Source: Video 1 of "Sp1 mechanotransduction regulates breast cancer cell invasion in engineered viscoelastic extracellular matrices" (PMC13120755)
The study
The authors embed human breast cells in 3D alginate-collagen I hydrogels whose stiffness, stress relaxation and collagen density can be set independently (eight combinations), and compare cell shape, invasion, migration and gene expression.

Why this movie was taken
It belongs to the single-cell migration assay with MDA-MB-231 metastatic breast cancer cells. The file has no descriptive caption; from the text and file order it is most likely the soft (about 100 Pa), slow-relaxing, low-collagen (0.5 mg/ml) gel, the reference condition. No drug is mentioned. Cells were stained with R18 membrane dye (white) before embedding and filmed from day 2 by confocal microscopy, 10x air objective. Single panel, apparently a maximum projection of a 100 µm thick stack. Recording lasted about 16 h. The printed clock runs only from 0:00:00 to 0:01:06 and seems to count frames (about 67), not real time; this would mean roughly 15 min per frame. Scale bar 200 µm.

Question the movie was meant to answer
What, if anything, do single cells in this gel do over the recording, in position and in shape?

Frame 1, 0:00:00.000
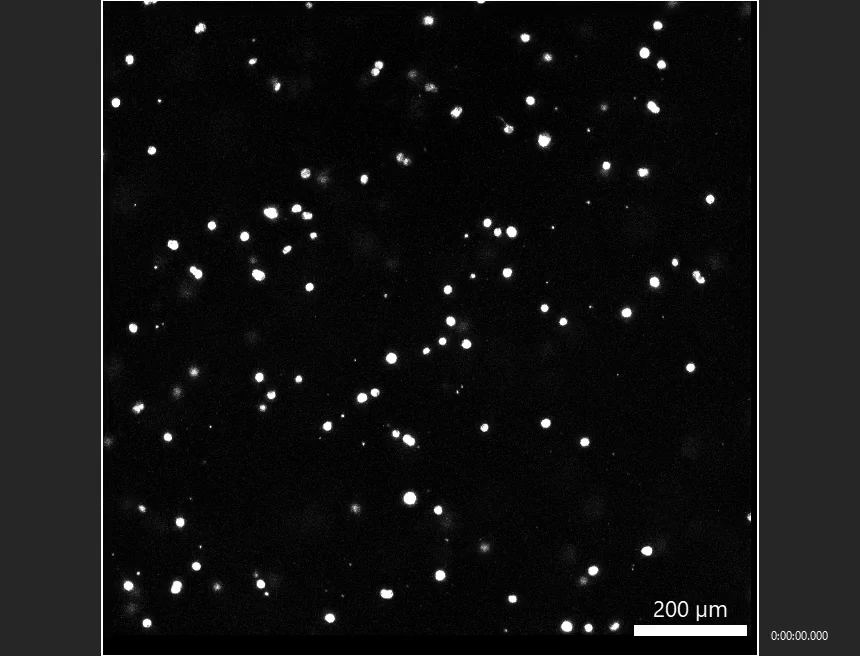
These are MDA-MB-231 cells, a mesenchymal-like metastatic breast cancer line, dispersed as single cells in an alginate-collagen I network. Collagen offers integrins something to grip. Alginate carries no native integrin-binding sites, and mammalian proteases cannot cut it, so it probably confines the cells within a fine mesh. In collagen-rich matrices these cells typically elongate, extend actin-driven protrusions, pull with actomyosin and squeeze or digest their way forward. Here, if the gel is indeed soft, slow-relaxing and low in collagen, it deforms easily but yields permanently only slowly, and it offers sparse adhesion. The movie asks whether cells can break symmetry and travel under those terms.

Two days after embedding, nearly all the cells are still rounded, compact bodies roughly 15–20 µm across, well separated, as expected when cortical tension dominates over spreading. One cell in the upper part of the gel trails a thin, curved process, so protrusion is at least possible. Several touching pairs could be recent daughters, neighbours embedded together, or cells overlapping in the projection. The small R18-positive specks are probably shed membrane or fragments of dead cells. R18 marks membrane, not viability, so roundness alone cannot separate confined living cells from dying ones, and a single frame says nothing yet about motility.

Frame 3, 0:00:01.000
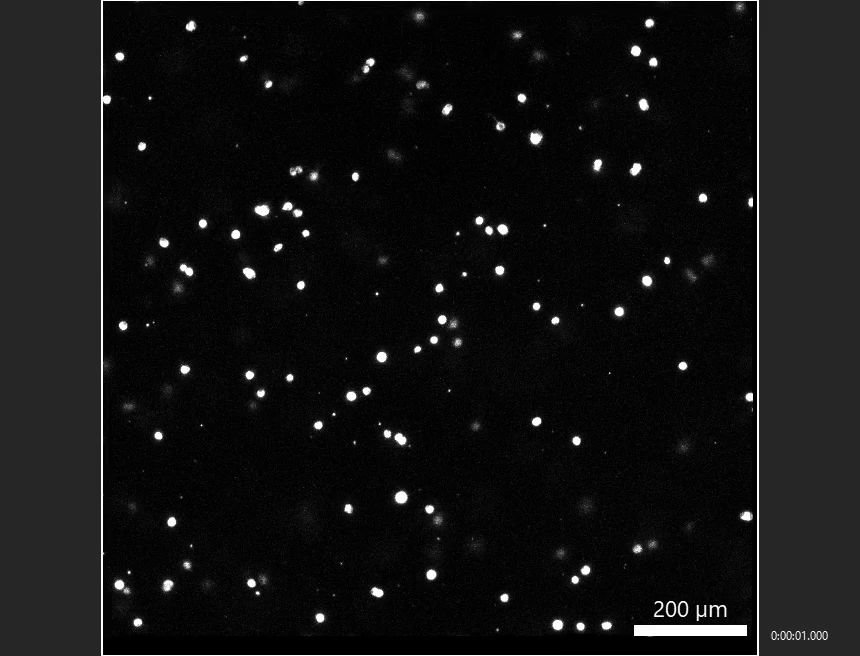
The cells are being carried along with their gel, and I see no clear sign of any of them migrating through it. Nearly every cell shifts by about 15 µm in the same direction while neighbours keep their spacing: the trio near the centre and the chain of rounded cells below it hold their arrangement. MDA-MB-231 cells crawling on their own would scatter in different directions, so this common shift is probably the soft gel settling or the stage drifting. Some cells fade while others sharpen, most likely because the sample also moved in depth, so brightness here does not report death or membrane loss.

The bodies stay mostly round, consistent with cortical tension still outweighing protrusion. The cell with the thin process keeps it: the process still reaches about as far from the body and has the same hooked tip, but is only about half as bright, so it has probably slipped out of focus rather than retracted. A mottled cell in the upper left now looks two-lobed; fragmentation, division and refocusing of adjacent cells all remain possible.

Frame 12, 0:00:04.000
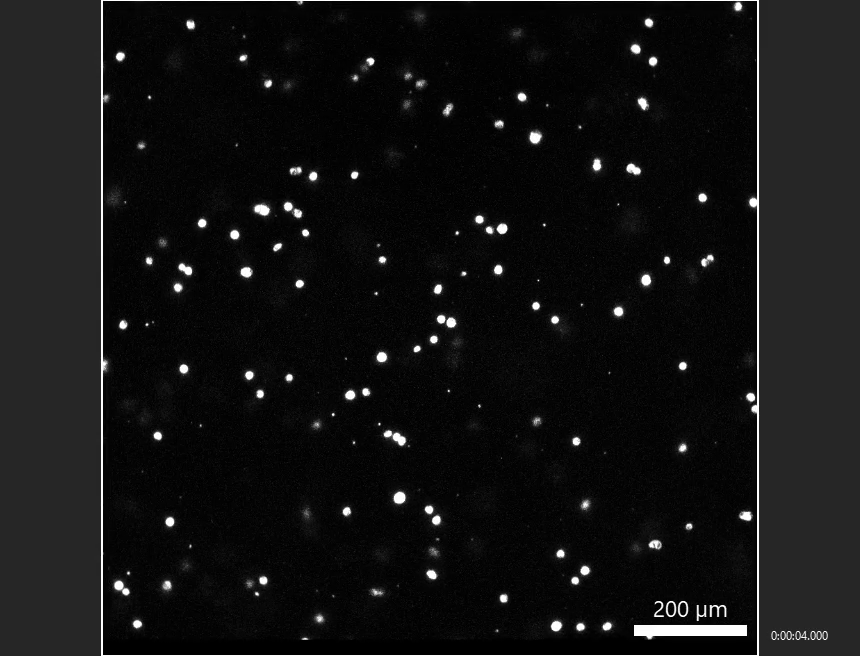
The cells stay where they are in the gel, rounded and without visible invasion. The shared sideways shift has almost stopped: most cells move only 1–3 µm, and the trio near the centre keeps its arrangement. If frames are about 15 min apart, this is roughly 45 min; MDA-MB-231 cells in collagen gels have been measured at about 0.5 µm/min, which would give around 20 µm of path in that time (PMC6136702). Sparse collagen and a mesh that relaxes slowly probably leave little traction or room to advance.

Cells sharpen and fade throughout the field, including close neighbours, so the gel is probably still settling in depth rather than cells arriving or dying.

The once-protruding cell keeps only a faint, short stub of its process on a round body. Retraction fits, though the outer part could also have left focus. One cell at the upper right resolves into two touching bodies, and a sharpening cell at the lower right shows two lobes. Division is possible, but so are rotating or refocusing pairs. The mottled cell at the upper left stays two-lobed without breaking up further, which weakens the case for ongoing fragmentation.

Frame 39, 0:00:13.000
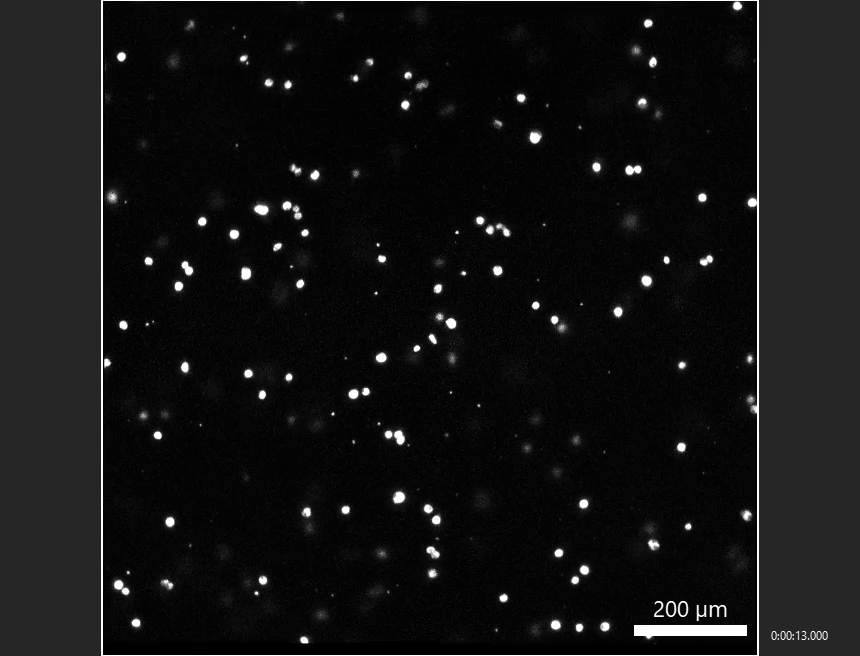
At least one cell has probably divided, while the population still does not migrate. The large, round cell at the end of the central upper trio, close to 20 µm across, stays whole for the first half of the interval. It then gives way to two smaller touching bodies that persist to the end. This order fits mitotic rounding and cytokinesis, which would mean the soft gel left room for division; without a DNA marker, apoptotic fragmentation or a refocused pair remains possible.

A cell in the central chain changes from round to elongated and stays so with its centre nearly fixed. That could be actomyosin-driven polarization without enough traction to advance, or an early division.

Most other cells remain round and within about 5 µm of their places, over probably two hours. Scattered cells keep sharpening or fading, consistent with continued depth drift. The two-lobed cell below the upper-right group now appears single, so lobing alone is weak evidence of division.

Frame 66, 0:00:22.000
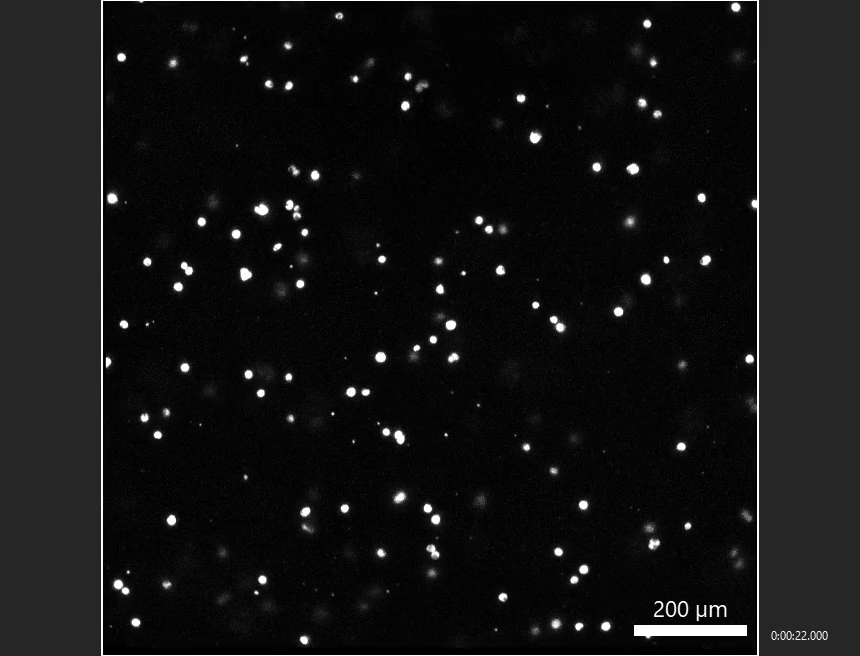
The cells still hold their positions, but some change shape or rearrange with a touching neighbour. Two doublets on the right side of the gel lose their side-by-side outline and become nearly single compact bodies. The cells may be pressing together or turning so that one overlaps the other in the projection. MDA-MB-231 cells are known to lack E-cadherin, so tight junctional compaction is less likely, and fusion cannot be inferred.

In the left-hand group, a compact body abruptly puts out a lobe at mid-interval, becomes three-lobed and then settles into a triangle. A blebbing cell would do this, and so would a small cluster rearranging.

The elongated cell in the central chain is round again in almost the same place, which suggests that it could change shape without gaining traction and makes an early division less likely. The putative daughters at the end of the upper trio stay distinct at first, then blur and dim together. They have probably left focus side by side, which neither supports nor weakens the division.

Most isolated cells move less than about 5 µm in probably two hours. Some sharpen as others fade, consistent with continued depth drift.

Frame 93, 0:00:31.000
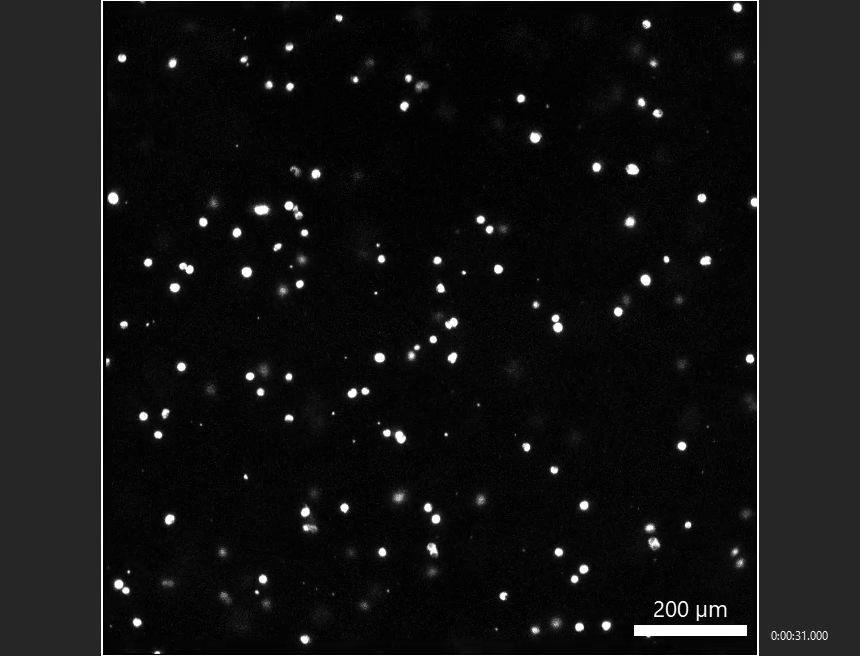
One cell in the central chain has probably divided, while the population still holds its place. This cell, about 20 µm across, stays large and round for the first half of the interval, then gives way to two smaller touching bodies that persist to the end. That order fits mitotic rounding and cytokinesis, and both bodies stay sharp, so this is a stronger candidate than the earlier one in the upper trio. Without a DNA marker, apoptotic fragmentation or a turning pair remains possible.

A round cell on the left elongates irregularly, then rounds again about 7 µm from where it began. Brief actomyosin contraction or protrusion could do this, with cortical tension restoring the sphere before sparse adhesions give lasting traction. An irregular cell in the upper-left group also becomes round and stays so. Such shape changes suggest some cells are alive and contractile.

Most others move under 5 µm in probably two hours, so changing shape is not producing sustained travel.

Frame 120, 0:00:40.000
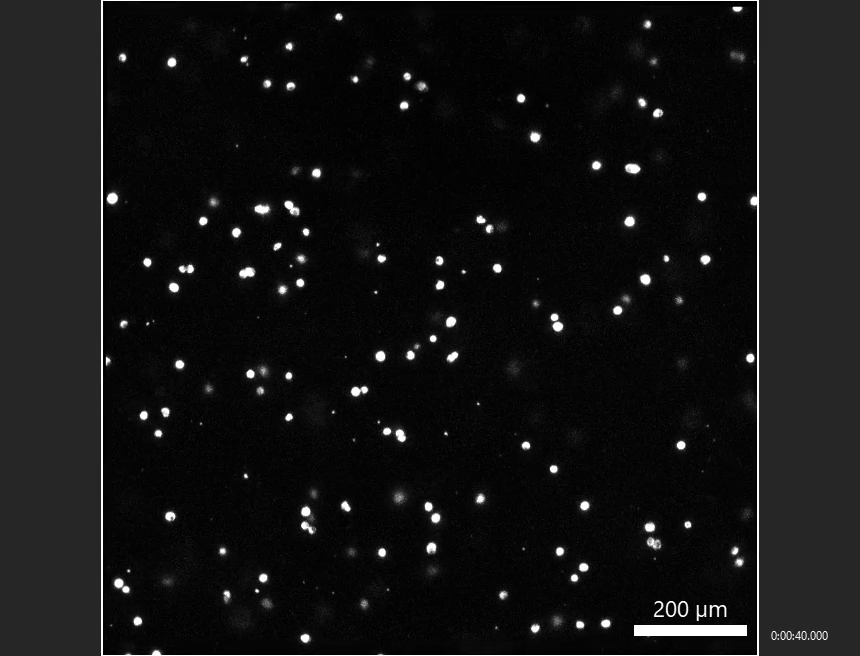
A large, round cell in the left-hand group may have divided. It starts close to 20 µm across, lengthens over three to four frames, probably close to an hour, then resolves into two touching bodies that persist while their shared axis turns. Rounding followed by cytokinesis could give this order. But this body was several-lobed before it rounded up, and the gradual opening is slow for anaphase, which normally takes minutes, so a pair lying one above the other and swinging back into view fits as well.

A touching pair in the central chain, the putative daughters from the last interval, keeps turning the same way before it looks like one compact body. Its neighbours stay put, so the pair itself rotates, perhaps by the two cells pulling on each other or on nearby collagen. Doublets can therefore hide one another in projection, which keeps that division uncertain too.

Just below the chain, two neighbours close gradually from about 23 to 15 µm apart, mainly because one moves. A short bridge spans the gap as they near, so one may have reached out and pulled; tilting in depth remains possible. Most other cells stay round and shift less than 5 µm.

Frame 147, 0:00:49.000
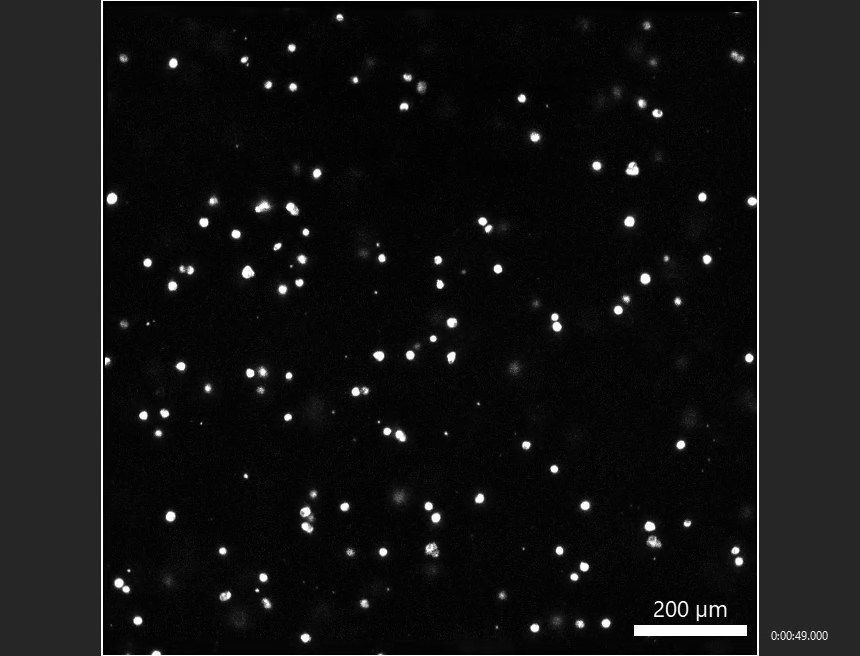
The cells remain anchored in place, while touching partners keep turning or deforming against each other. In the left-hand group, the pair that opened in the last interval swings on by about another 45° in the same direction and ends as one compact, slightly triangular body about 20 µm across. Daughters can press together after cytokinesis, but one body sliding behind the other in projection fits too, so whether this pair arose by division stays open.

A doublet at the upper right first separates into clearer lobes, then becomes a three-lobed cluster within one frame. One partner may have divided, or a third cell or a large bleb may have come into view.

Near the bottom centre, a bright compact body, two-lobed in earlier frames and so probably a pair, turns patchy and lobed and stays so. Blebbing or early apoptotic fragmentation is plausible; dye internalised into vesicles or a focus change could look similar.

The neighbours that had closed to about 15 µm approach no further, which argues against sustained crawling. Most cells shift under 5 µm.

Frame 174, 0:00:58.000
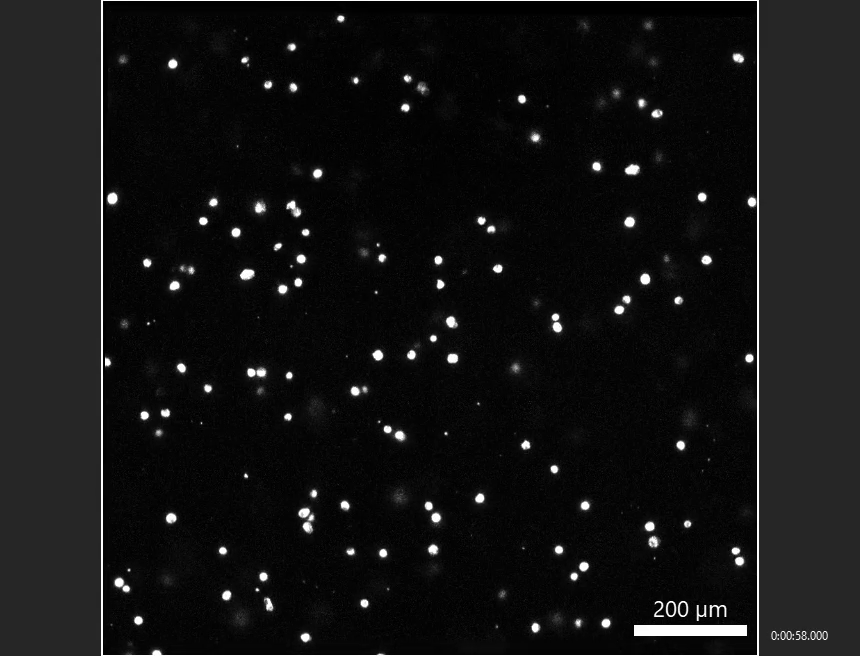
The cells remain in place, but one shows that protrusion is possible here without gaining ground. A round cell on the left side of the gel extends a thin process late in the interval, briefly looking like a teardrop, then retracts it and rounds up within about 5 µm of its start. Actin-driven protrusion with too little collagen grip to hold it would fit; a membrane tether pulled from the cell could look similar.

The patchy cell near the bottom centre is compact and bright again, so my suggestion of apoptotic fragmentation now looks unlikely; blebbing or refocusing fits better.

In the left-hand group, the triangular body becomes two-lobed again, consistent with a pair that had partly overlapped, and a body in the central chain also turns lobed. The upper-right cluster goes the other way, compacting to two lobes.

One pair near the centre separates from about 16 to 24 µm, perhaps by rotation or slight crawling. Most others move less than 5 µm in probably two hours.

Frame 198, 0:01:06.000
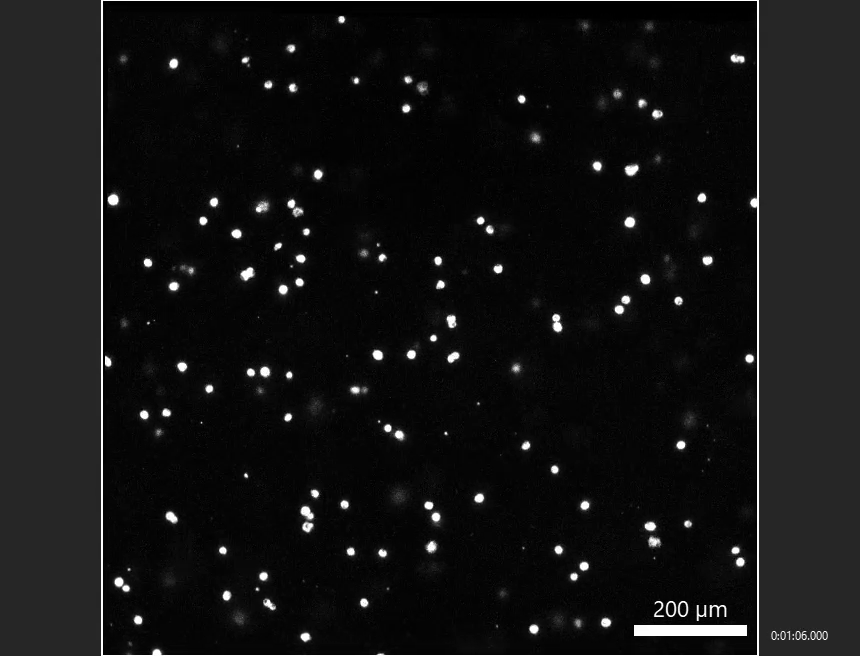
One more cell has probably divided, and the population ends the recording still anchored. A round cell at the lower left, close to 20 µm across and single since the first frame, becomes two separate lobes within one frame at mid-interval, and the two stay in contact to the end. Mitotic rounding followed by fast cytokinesis fits well, and this is the cleanest candidate in the movie. The body at the end of the central chain also opens into two lobes, but it was a doublet earlier and had compacted, so a pair turning back into view is more likely. The upper-right cluster opens and closes in the same way.

Two cells near the centre, one of them beside a dim neighbour, stretch to a tapered point and shorten again within a few micrometres of their start; the longer point lasts about an hour. This repeats the earlier pattern of protrusion without lasting grip. A left-hand pair separates from about 17 to 25 µm, mostly at the end, by slight crawling or rotation.

Over the recording, apart from the early shared drift, cells mostly stay round and in place while a few change shape. Sparse adhesion and slow relaxation could explain this, but this movie alone cannot separate them.

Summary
The MDA-MB-231 cells sit singly or in small clusters in a gel that probably offers sparse collagen for integrins to grip, within an alginate mesh they cannot cut. Cortical tension keeps most of them round, about 15–20 µm across. Between clock 0:00:00 and 0:00:01 they shift together by about 15 µm, most likely carried by settling gel or stage drift. After that most cells stay close to their places to 0:01:06, probably about 16 h: among cells followed throughout, the median net displacement is about 4–5 µm.

A minority change shape. One cell trails a thin process at the start, one elongates (0:00:07–0:00:15), and three extend short-lived points or processes (0:00:49–0:01:06) and round up again. Three single, round cells become touching pairs within one frame: at the end of the upper trio (0:00:09–0:00:10), in the central chain (0:00:26–0:00:27) and at the lower left (0:01:01–0:01:02). Division is likely for these. Other doublets open and close repeatedly, because touching pairs turn and hide one another in projection; the splitting body in the left-hand group (0:00:31–0:00:40) had already been lobed and may be one of them. Some cells fade while others sharpen throughout, so changes in brightness do not establish death.

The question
Partly answered. In position, most cells do not migrate laterally: after the shared early shift, the frames at 0:00:04, 0:00:31, 0:00:49 and 0:01:06 show much the same constellation of cells. A few neighbours change spacing by 6–9 µm, without sustained travel. In shape, most remain round, with brief elongation or protrusion in a few and probable divisions in some. Another recording from the same set (Video 4, gel not identified here) has far more elongated bodies, about 16–24% at least twice as long as wide against 1–7% here, so the assay can show spreading when it occurs. Movement in depth is not resolved, because the stack appears to be projected. Viability is unmeasured, so some still cells may be dead. One probable reference gel cannot show whether low collagen, slow relaxation or softness holds the cells in place.

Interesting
1. Cells may divide while still unable to travel. Single, round cells become persistent pairs within about 15 min, suggesting the gel makes room for mitosis. Cancer cells in collagen gels are known to push the matrix aside as they elongate in mitosis (PMC7887597). Confidence is moderate to good for the lower-left cell and moderate for the other two. A DNA reporter, a caspase-3/7 dye and full z-stacks would separate division from apoptosis and overlap.

2. Protrusions form but do not hold. Teardrop and tapered shapes retract within a few micrometres of their start, as expected if actin pushes out but adhesions slip. Confidence is good for the shape change and low for the mechanism. An F-actin reporter and bead-based traction mapping could test it, comparing more collagen, RGD-alginate and β1-integrin blockade.

3. Touching pairs rotate in place. The pair in the central chain turns through roughly 190° in one direction between 0:00:27 and 0:00:36, probably about two hours, and the left-hand pair by roughly 90° between 0:00:32 and 0:00:44, while their neighbours stay put. Cells may be motile against each other yet unable to pull through the gel; passive rolling or a change in tilt is the alternative. Confidence is good for the turning and low for the cause. Tracking both partners and embedded beads in 3D, with and without myosin inhibition, would decide.

